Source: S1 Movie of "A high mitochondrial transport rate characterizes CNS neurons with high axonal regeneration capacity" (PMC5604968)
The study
The authors grow embryonic day 18 mouse cortical neurons in microfluidic chambers that separate axons from cell bodies, cut the axons, and film cargo transport in the regrowing axons. They compare neurons lacking PTEN and SOCS3 (floxed alleles, Synapsin-Cre), known from earlier in vivo work to regenerate well, with Cre-negative littermate controls.

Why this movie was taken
It shows mitochondria in regrowing axons 20 h after the cut. Bright spots are mitochondria labelled with transfected MitoDsRed2, shown in white on black; the axon itself is not labelled in this channel. Spinning disc confocal, 20x objective, 37°C, one image every 2 s for 60 images (about 2 min) per recording; the analysed stretches were 80–120 µm long, 150 µm from the axon tip. The first and last frames show different fields, so the file probably plays two recordings in succession, one per genotype; which comes first, and which side faces the cell body, is not known from these frames. No scale bar or clock is visible in them.

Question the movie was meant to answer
How do mitochondria behave in regrowing axons of each genotype, and does this differ between them?

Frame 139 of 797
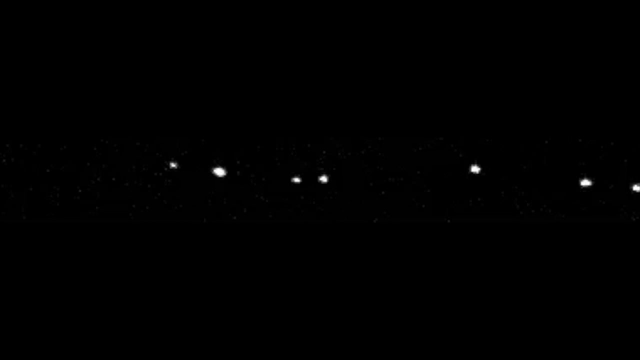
A cut cortical axon that is rebuilding its shaft must supply its distant tip with ATP and calcium buffering, and it does so partly by distributing mitochondria. In axons generally, kinesin-1, coupled through Miro and TRAK adaptors, carries mitochondria along plus-end-out microtubules toward the tip. Dynein returns them toward the cell body, and anchors such as syntaphilin hold many in place, so each mitochondrion is either travelling, pausing or docked. PTEN restrains PI3K–Akt–mTOR signalling and SOCS3 restrains JAK–STAT3. Removing both raises the neuron's growth capacity, and the experiment asks whether it also changes how mitochondria move in the regrown axon. The movie's opening card names this first recording as the floxed control, 20 h after injury, so both brakes should still operate here.

This control axon holds a sparse, discontinuous set of seven MitoDsRed2-labelled mitochondria, strung along a gently wavering path that presumably follows the unlabelled shaft. They are compact, separate organelles rather than a network, as is typical of cortical axons, though at 20x their true lengths are blurred. Spacing is uneven: two sit close together mid-stretch, while a long segment beyond them has none, so local supply probably differs along the axon. The dimmest may be smaller or out of focus. One frame cannot separate docked from moving mitochondria; displacement in later frames will show which are being transported.

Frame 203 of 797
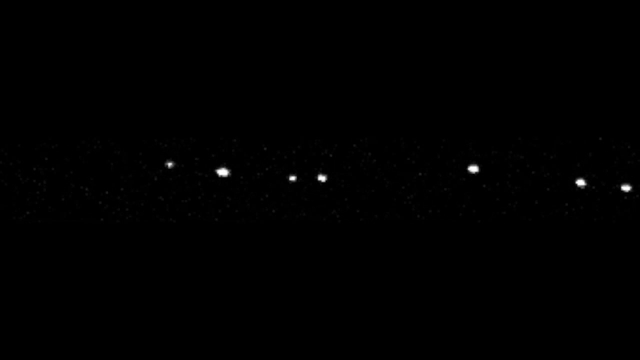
The control axon's mitochondria are mostly held in place, but a few make short excursions that yield little net transport. The dimmest one stays put at first, then runs up beside its bright neighbour, lingers there and returns to slightly beyond its starting point. It stays a separate organelle afterwards, so there is no sign of lasting fusion, though 20x cannot exclude brief contact. Its reversal along the axon's path probably reflects kinesin and dynein bound to the same mitochondrion taking turns in control, with the neighbour or local microtubules perhaps interrupting the run.

The outermost mitochondrion on the far side of the sparse segment steps inward once and stops. The one next to it later shifts the same way, then recovers part of the distance. The remaining four barely move, consistent with docking, for example by syntaphilin, or with long pauses. Their stability argues against the whole axon sliding. Which direction leads to the tip cannot yet be assigned.

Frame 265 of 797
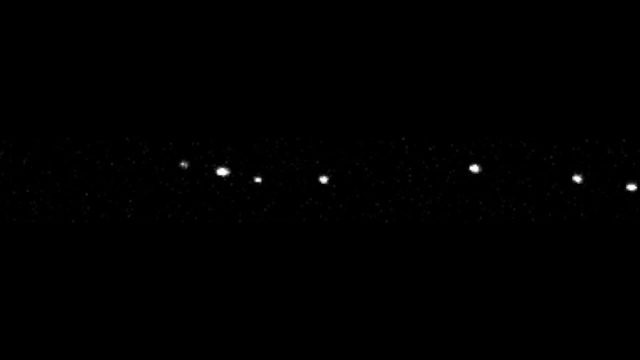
Two mitochondria now make short, directed runs in opposite directions and stop again, so the axon is moving cargo intermittently both ways. The smaller of the mid-stretch pair leaves its partner quickly, runs toward the brightest mitochondrion, halts short of it and then only jitters. Soon after, the dimmest one steps toward the same bright mitochondrion from the other side and also stops. If axonal microtubules share one polarity, as in axons generally, one run was probably kinesin-driven and the other dynein-driven, though which is which cannot be assigned.

The run corrects my docking suggestion for the smaller mid-stretch mitochondrion, which was only pausing. The brightest holds its site except for one brief displacement and return, suggesting a tether with some slack. Its former partner and the one across the sparse segment remain nearly fixed, while the outermost two creep slowly apart. Seven separate mitochondria persist, so this is redistribution without visible fusion or division, and still little net delivery.

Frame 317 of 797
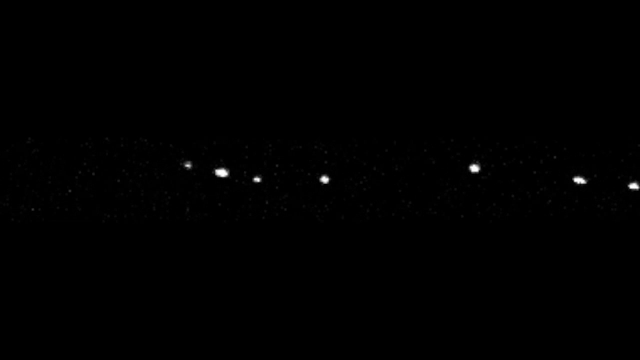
The control axon's mitochondria have settled into a mostly stationary phase, with no long run in either direction. The small mid-stretch mitochondrion stays where its run ended, so it has changed site rather than made a brief excursion, at least so far. Whether it is now anchored or merely paused with its motors disengaged cannot be told. Only the dimmest keeps edging toward the brightest, late in the interval and without reaching it, as expected of weak or opposed motor pulling.

The outermost two at first continue to creep apart, the inner one drifting inward for about 14 s while the outermost inches outward. The inner one then steps back and ends slightly outward of where it began. Because the other bright mitochondria hold still, this is not the whole axon sliding; small, opposed motor steps or local shaft movement could explain it. The inner of these two looks elongated along the axon, but this comes and goes, so it is not evidence of division. Seven mitochondria remain, with negligible net delivery.

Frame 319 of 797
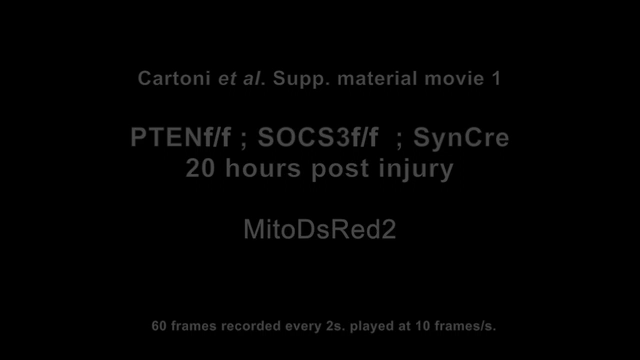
The control recording has ended, and no mitochondria are visible now. The card names PTEN/SOCS3-floxed neurons with Synapsin-Cre at 20 h after injury, so it introduces the next axon, just as the opening card introduced the axon just watched as the floxed control, whose PTEN and SOCS3 brakes on growth signalling should still operate.

The first recording is therefore the baseline: over about 2 min, seven separate mitochondria mostly held their sites, with a few short runs, one reversal and little net delivery. It fits a regrowing axon in which most mitochondria are docked or pausing at any moment, though one axon cannot represent a genotype.

If losing both brakes increases transport, the next axon should show more mitochondria moving, longer or faster runs, or fewer pauses. A similarly stationary set would argue against a large effect in that stretch.

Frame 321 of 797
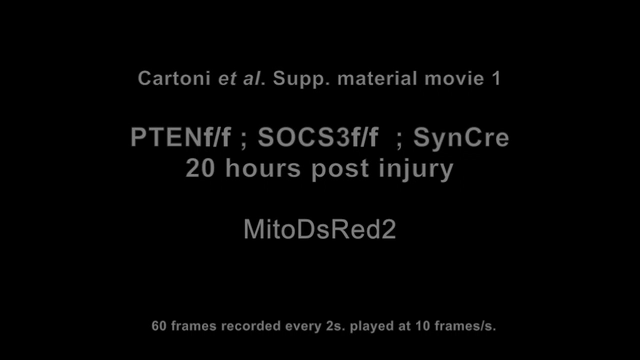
No axon is in view, so this interval says nothing new about mitochondrial transport, and the control axon remains the baseline. The genotype card is still fading in. In the coming neurons Synapsin-Cre should have deleted PTEN and SOCS3, though the card reports genotype, not loss of either protein.

The card's timing (one image per 2 s, shown at 10 per second) means mitochondria appear to move 20 times faster than they do. The quick-looking runs in the first axon therefore took several seconds or more. In cultured hippocampal neurons, moving mitochondria average about 0.6 µm/s and peak near 1.1 µm/s (PMC2515853), or about 1–2 µm between images, so long runs should be trackable in the next axon, but pauses shorter than 2 s could be missed.

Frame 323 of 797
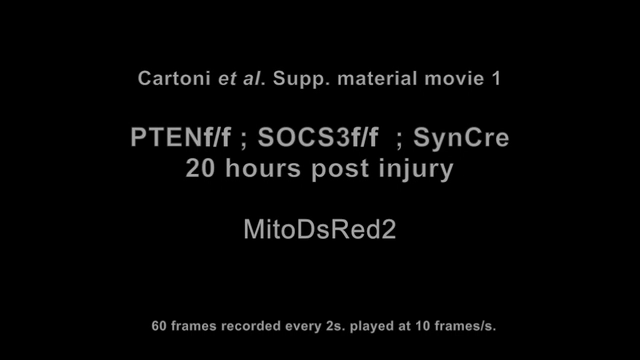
The regrowing axons are still out of view: only the genotype card has brightened, so no mitochondrial movement, docking or change in number can be read from this interval. The control baseline remains the mostly stationary first axon.

One limit applies to the comparison ahead. MitoDsRed2 marks the mitochondrial matrix, so it will show where mitochondria are and whether they move, but not how much ATP they make or how well they buffer calcium. More movement in the PTEN/SOCS3-deleted axon would therefore point to altered motor activity or anchoring, without showing that its tip is better supplied with energy.

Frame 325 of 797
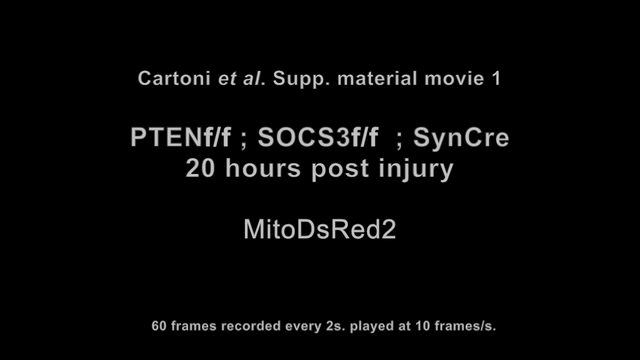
No axon has come into view, so mitochondrial transport cannot be assessed here; only the genotype card has brightened further, and the control baseline stands.

The 20 h delay it names matters for reading both axons. In other neurons, cutting an axon lets calcium flood in, and calcium binding to Miro can halt mitochondria (PMC5886184) until the membrane reseals and calcium is pumped out. In cultured retinal axons, mitochondrial movement falls right after cutting and recovers by one day in the axons that regrow (PMC11451009). By 20 h the acute arrest has therefore probably passed, so the mostly stationary mitochondria of the first axon more likely reflect ordinary docking and pausing during regrowth than immediate injury shock. MitoDsRed2 does not report calcium, so this remains an inference. For the same reason, any difference in the next axon would more likely reflect a sustained effect of losing PTEN and SOCS3 on motors, anchors or microtubules than a different immediate response to the cut.

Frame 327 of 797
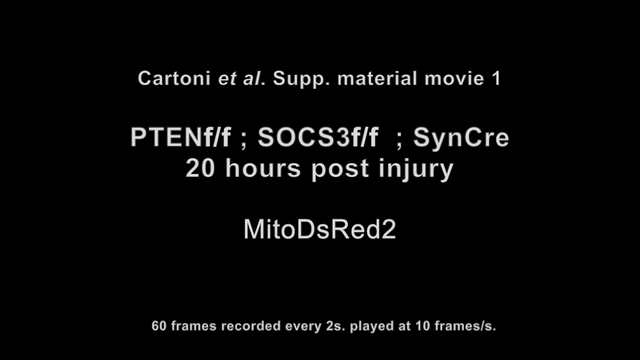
The axons stay out of view and only the genotype card brightens, so this interval shows no mitochondrial behaviour, and the first axon remains the Cre-negative baseline.

What the next axon's mitochondria do could hint at which part of the transport machinery PTEN and SOCS3 loss affects. If more mitochondria leave their sites but run at ordinary speed, weaker docking or easier motor recruitment would be the likelier cause. If a similar number move but run faster or farther, a change in motor activity or in the microtubule tracks would be more plausible. Both are guesses, and one 2 min recording per genotype could illustrate a difference without establishing it.

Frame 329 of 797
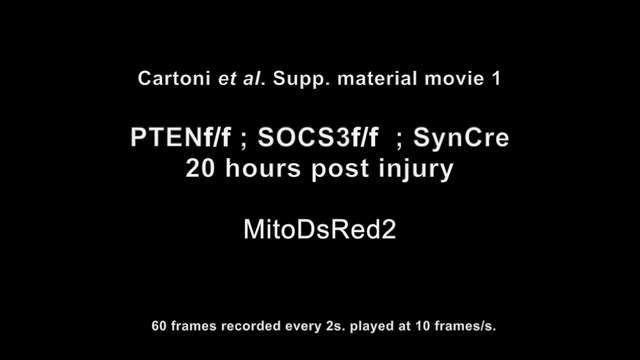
No axon is in view and the genotype card has only finished brightening, so mitochondrial transport did not visibly change and the control baseline stands.

The card does raise one point about the neurons to come. The Synapsin promoter turns on as neurons mature, so Cre has probably removed PTEN and SOCS3 gene function before the axon is cut, with existing protein then declining by turnover. Any altered transport could therefore predate injury rather than be a response to it, and a 20 h recording alone cannot separate the two. In retinal ganglion cells lacking both genes, mitochondria moved more than in wild type only in regrowing axons, not in uninjured ones (PMC11451009), but cortical neurons need not behave alike. Synapsin-driven Cre is also often mosaic between neurons in other preparations, and MitoDsRed2 does not report recombination. A mostly stationary next axon could thus come from a neuron that kept its brakes, another reason not to read one axon as the genotype.

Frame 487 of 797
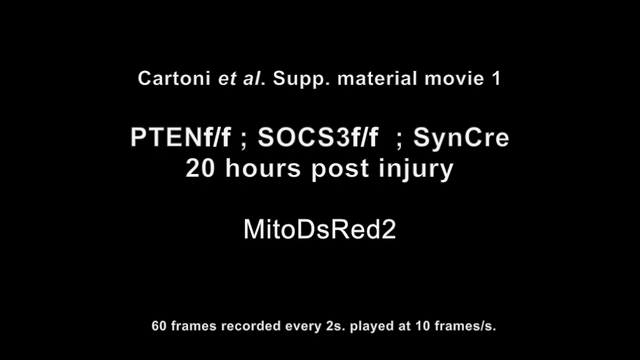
No axon comes into view and the genotype card simply holds, so neither the mitochondria nor their transport can be assessed. The hold is not elapsed time in the culture: the next axon will be a separate recording, not a later state of the one already seen, and its mitochondria cannot be matched to the earlier seven. The mostly stationary first axon remains the comparison, as the labelled Cre-negative control.

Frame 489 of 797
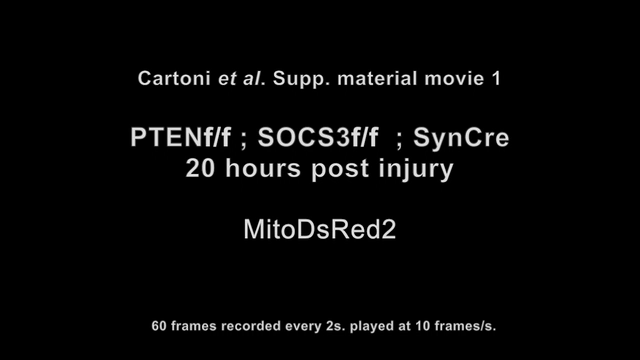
The regrowing axons remain out of view, so nothing can be said yet about how their mitochondria move, dock or pause. The genotype card is only beginning to dim, which suggests that a recording of a PTEN/SOCS3-floxed, Synapsin-Cre axon is about to follow, to be compared with the control axon already seen.

When the axon appears, its first image will show only how many mitochondria lie in that stretch and how they are spaced. Density is a poor guide to transport, because a crowded axon may hold mostly docked mitochondria and a sparse one may have mitochondria passing through quickly. The informative comparison with the first axon will be the fraction of mitochondria that leave their sites, and how far they run before stopping or reversing.

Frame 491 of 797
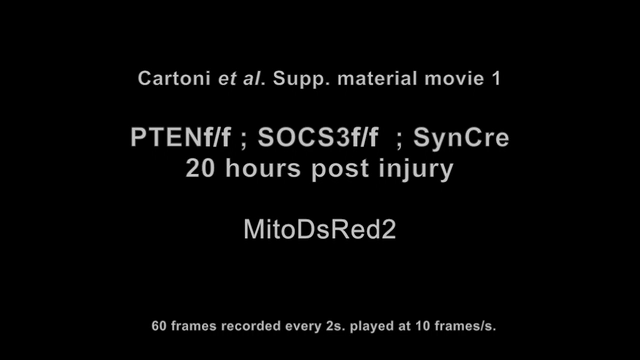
No axon is in view and the genotype card only dims further, so the mitochondria give no new evidence and the mostly stationary first axon remains the Cre-negative baseline.

One limit on the coming axon follows from where it was filmed. The analysed stretch lies about 150 µm behind the growing tip, and at the 0.5–1 µm/s typical of fast axonal mitochondria elsewhere, even an uninterrupted run would need roughly 2.5–5 min to cover that distance. A 2 min recording can therefore show mitochondria passing through the shaft, but not their arrival at the tip or their capture there. If the PTEN/SOCS3-deleted axon does move more mitochondria, that would describe traffic in the shaft, and greater supply to the tip would still be a guess.

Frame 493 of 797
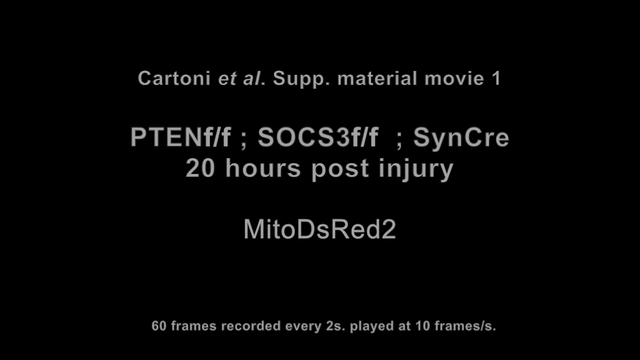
No axon is in view yet and the genotype card only dims further, so this interval shows nothing about the mitochondria, and the mostly stationary first axon remains the Cre-negative baseline.

One plausible link between the deleted genes and transport is worth having in mind. Without PTEN, Akt is more active and restrains GSK3β, a kinase reported in other systems to affect kinesin-based transport and microtubule-associated proteins, though its effect on mitochondrial movement has varied between studies. Loss of SOCS3 would act more slowly, through STAT3-driven transcription. The coming axon could therefore move more mitochondria because existing motors and tracks are regulated differently, or because the neuron makes different amounts of transport proteins. MitoDsRed2 reports only the resulting movement and cannot separate these routes, so both remain guesses.

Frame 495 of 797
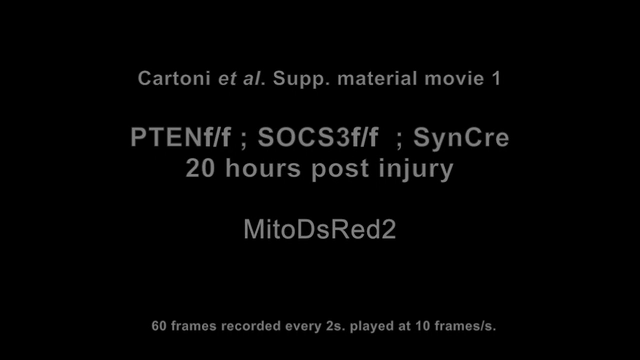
No axon has come into view and the genotype card only dims further, so mitochondrial transport cannot be assessed, and the mostly stationary first axon remains the Cre-negative baseline.

One caution applies to any passing mitochondria in the coming recording. Because MitoDsRed2 is transfected, probably only some neurons carry it, so a single labelled file of mitochondria most likely belongs to one axon. Axons in microfluidic chambers often run alongside one another, however, and the shafts are unlabelled here. Two mitochondria that seem to cross could therefore be sharing one axon's microtubules or travelling in neighbouring axons, and an apparent meeting would not by itself show contact or fusion.

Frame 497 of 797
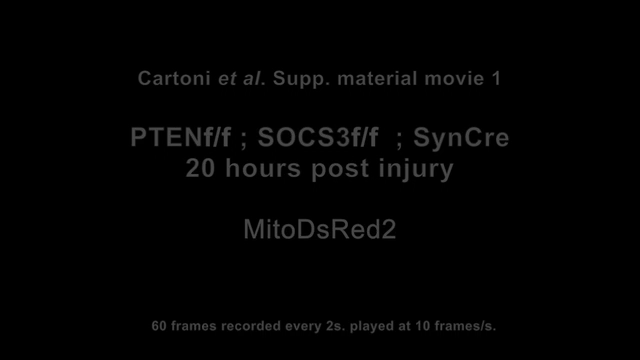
The regrowing axons are still out of view and the genotype card has only dimmed further, so mitochondrial transport cannot be assessed. The mostly stationary first axon remains the Cre-negative baseline.

Mitochondrial size is another possible influence on the coming axon. In other cell types, mTORC1 promotes mitochondrial fission by raising translation of the fission factor MTFP1, and in neurons shorter mitochondria are often the more mobile ones. Losing PTEN could therefore change transport indirectly, by altering the size of the cargo rather than its motors or anchors. This is a guess, and 20x blur would hide all but large differences in length. If small mitochondria travel while long ones stay put, that would be compatible with it but would not prove it.

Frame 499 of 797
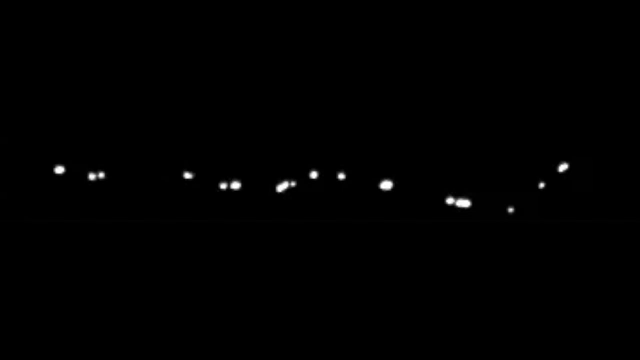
The axon introduced by the Synapsin-Cre card, presumably PTEN/SOCS3-deleted, carries about sixteen distinguishable mitochondria, against seven in the control axon. The larger number could reflect more mitochondria exported or made, more division, more retention, or ordinary variation between axons. Without a scale bar, and with stretches of 80–120 µm, it cannot be read as a density difference.

The mitochondria are again separate and unevenly spaced, but several lie in close pairs, including a small one almost touching an elongated one. Such pairs could be recent division products, mitochondria passing or stalled beside each other, or neighbours sharing a docking site. The longer ones may themselves be two organelles merged by 20x blur. Because this is the first image of the axon, none can yet be called moving or docked; small mitochondria that leave these pairs would reveal active transport.

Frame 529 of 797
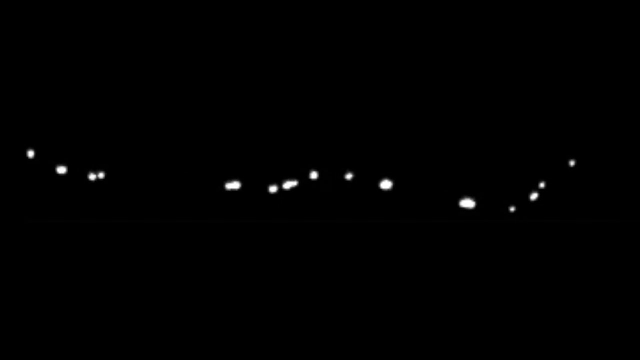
The Synapsin-Cre axon is actively redistributing mitochondria, with more traffic in these 20 s than the control axon showed over similar spans. One mitochondrion runs up to a close pair, overlaps it for a few seconds, and a mitochondrion of similar brightness continues beyond at about the same pace into the next cluster, most simply the same organelle passing through. If the field spans 80–120 µm, it covers ground at about 0.7–1.1 µm/s, an ordinary speed for a moving mitochondrion. Another joins its large neighbour and is not resolved again, which could be fusion or overlap. A further mitochondrion enters at the opposite end of the stretch and stops almost at once.

The elongated mitochondrion near the far end shuffles beside a small stationary one, then yields two parts. The brighter passes the resident inward while the dimmer travels outward. This is either division, with opposing motors taking one product each, or two overlapping mitochondria separating; its bilobed start favours neither decisively.

Most others hold their sites, so the axon is not sliding. Passing a resident suggests docked mitochondria need not block the tracks. Most runs share one direction, but which motor drives them remains unknown.

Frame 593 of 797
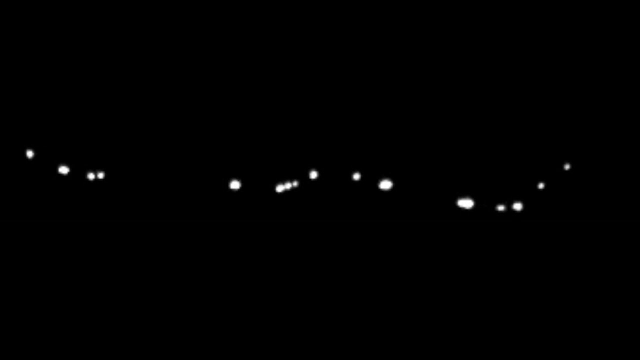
The Synapsin-Cre axon now carries one mitochondrion on the longest run in either recording so far, and it passes every resident in its way. It leaves the middle cluster, passes a stationary mitochondrion, pauses for about 4 s, then runs past two more and merges briefly with the large elongated one. About 4 s later a mitochondrion of matching brightness appears beyond that body, just where an unbroken run would put it, so it most simply passed through rather than docked or fused. If the field spans 80–120 µm, its fast phase is about 0.8–1.25 µm/s and the run since leaving the cluster covers some 25–40 µm in 40 s. The brief pause followed by a full-speed run suggests motors re-engaging.

A second mitochondrion runs the opposite way at the same time. The bright one beyond the large body first wavers inward and back, then around 50 s into this axon's recording runs inward, meets a paused neighbour of equal brightness, and one of them continues into the large body and is not resolved again. That neighbour had itself left the large body earlier, and later creeps on outward to a small resident. The faint outermost one also reversed. Opposing motors thus drive cargo both ways within this part of the axon.

The mitochondria at the opposite end barely moved.

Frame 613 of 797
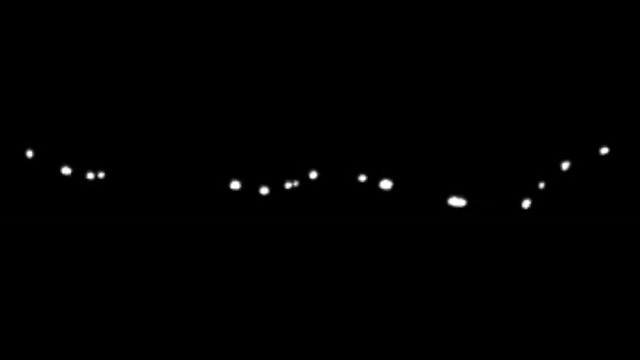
The Synapsin-Cre axon's long-range mitochondrion keeps travelling outward over these 13 s. It runs into a bright mitochondrion lying beside a small resident, the three blur together, and within about 4 s one of similar brightness leaves on the far side. Its continuous advance makes passing through likelier than a handover, though crowding leaves that possible. It slows while overlapping the next small resident, re-emerges beyond it and speeds up to the outermost one, where the two are no longer resolved. Because that small resident reappears unchanged in place, this was passing rather than lasting fusion, with slowing perhaps from crowding on shared tracks. Another mitochondrion enters at the far end, moving inward.

The bright mitochondrion it passed also creeps outward. Elsewhere traffic runs the other way: a mitochondrion leaves the middle cluster inward, steps partly back, then continues inward, suggesting opposed motors. The large elongated mitochondrion abruptly shifts and lengthens inward too, perhaps because the one that ran into it earlier is still overlapping or has joined it. Most others stay docked or paused.

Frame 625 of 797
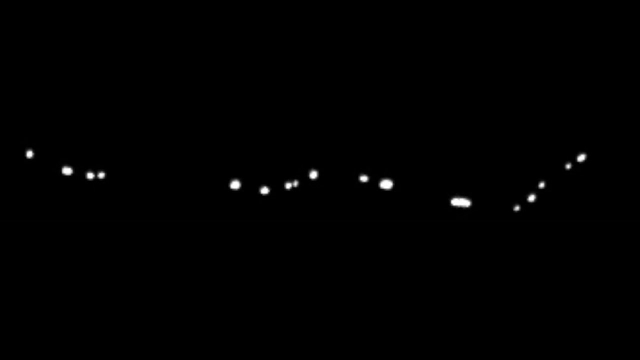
The Synapsin-Cre axon is moving mitochondria both ways through one short stretch at once. Over roughly 8 s, the outward traveller separates from the resident it had overlapped, meets the brighter mitochondrion that entered earlier and is now running inward, then re-emerges beyond it and leaves the field at about 1 µm/s if the field spans 80–120 µm. If it is one organelle throughout, it has crossed about two-thirds of the field in a little over 80 s. The incomer slows and stops short of the small resident. Brightness and direction persist across both encounters, favouring passing over lasting fusion, with kinesin and dynein probably driving opposite cargoes within one shaft, though neighbouring axons remain possible.

Nearer the large elongated mitochondrion, the merged bright body separates into its two earlier members. The brighter edges outward, and the dimmer returns to the site it held before the crowding. This is overlapping organelles coming apart, not division, and the small one behaves as if tethered with some slack. The middle cluster and opposite end stay essentially fixed, so activity remains local.

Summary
In an axon, opposing kinesin and dynein motors and docking anchors determine which mitochondria travel, supplying ATP and calcium buffering away from the cell body. Each image lasts three movie frames (2 s). Distances assume a field of 80–120 µm.

In the first axon, labelled control (frames 139–317, about 2 min), seven mitochondria mostly held their sites. One ran to a neighbour and back between about 18 and 36 s; two made short opposing runs at about 44–56 s. The excursions covered about 9 µm at most, and the rest of the recording was nearly still, with little net delivery.

The second axon, labelled Synapsin-Cre (frames 499–677, about 2 min), held about sixteen mitochondria. What is most simply one mitochondrion crossed about two-thirds of the field in 82 s, about 50–80 µm, passing resident after resident before leaving (499–625). Others ran the opposite way, including one into the large elongated mitochondrion near 50 s and one met by the traveller at about 80 s. Traffic continued to the end: the elongated mitochondrion slid inward by about 86–96 s, another mitochondrion entered near 94 s, a bright one ran outward past a small resident, and one left a long-stationary resident near 112 s (629–671). Many still stayed fixed, so long runs were superimposed on a largely docked or pausing population.

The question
Partly answered. Mitochondria in both axons dock or pause, run and reverse, but only the Synapsin-Cre axon shows long runs, repeated passing and entry and exit from the field; the control shows only short excursions. This suggests that losing both brakes increases mitochondrial transport. The difference is clearest in persistence. Two of seven control mitochondria travelled more than about 5 µm, against at least five of about twenty, so a larger mobile fraction is not shown. The control's brief runs were about as fast as the long run. In sister recordings, synaptophysin vesicles and Rab7 endosomes move in both genotypes with no obvious gain after deletion, which hints at a mitochondrial effect. In retinal ganglion cells lacking both genes, regrowing axons also show more mitochondrial movement (PMC11451009). Recombination is not shown, there is one axon per genotype, and direction relative to the tip, energy supply and any causal link to regrowth remain unknown.

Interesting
1. Run length, not speed, separates the two axons (139–317 against 499–625). Weaker anchoring, or motors that re-engage quickly after pauses, could keep mitochondria moving. Confidence: moderate for the pattern, low for cause with one axon each. Test: measure run length, pause time and speed in many axons, with and without syntaphilin.

2. Traffic in the second axon concentrates in its middle and one end, while the opposite end hardly moves (529–677). Local anchoring, track organization or ATP demand could set this. Confidence: moderate for the pattern, low for cause. Test: image syntaphilin, EB3 comets and an ATP sensor with mitochondria, over longer recordings.

3. Most apparent mergers resolve within seconds into a traveller and an unchanged resident, so they are mainly passing (511–517, 583–593, 601–625). Docked mitochondria may therefore leave tracks free, though crowding sometimes slows the traveller. One early split (499–529) and the mitochondria that entered the large body remain unresolved between overlap, fusion and division. Confidence: fairly high for passing, low for shared tracks, since neighbouring axons are possible. Test: photoactivate matrix GFP in one mitochondrion to look for content transfer, and label single axons.

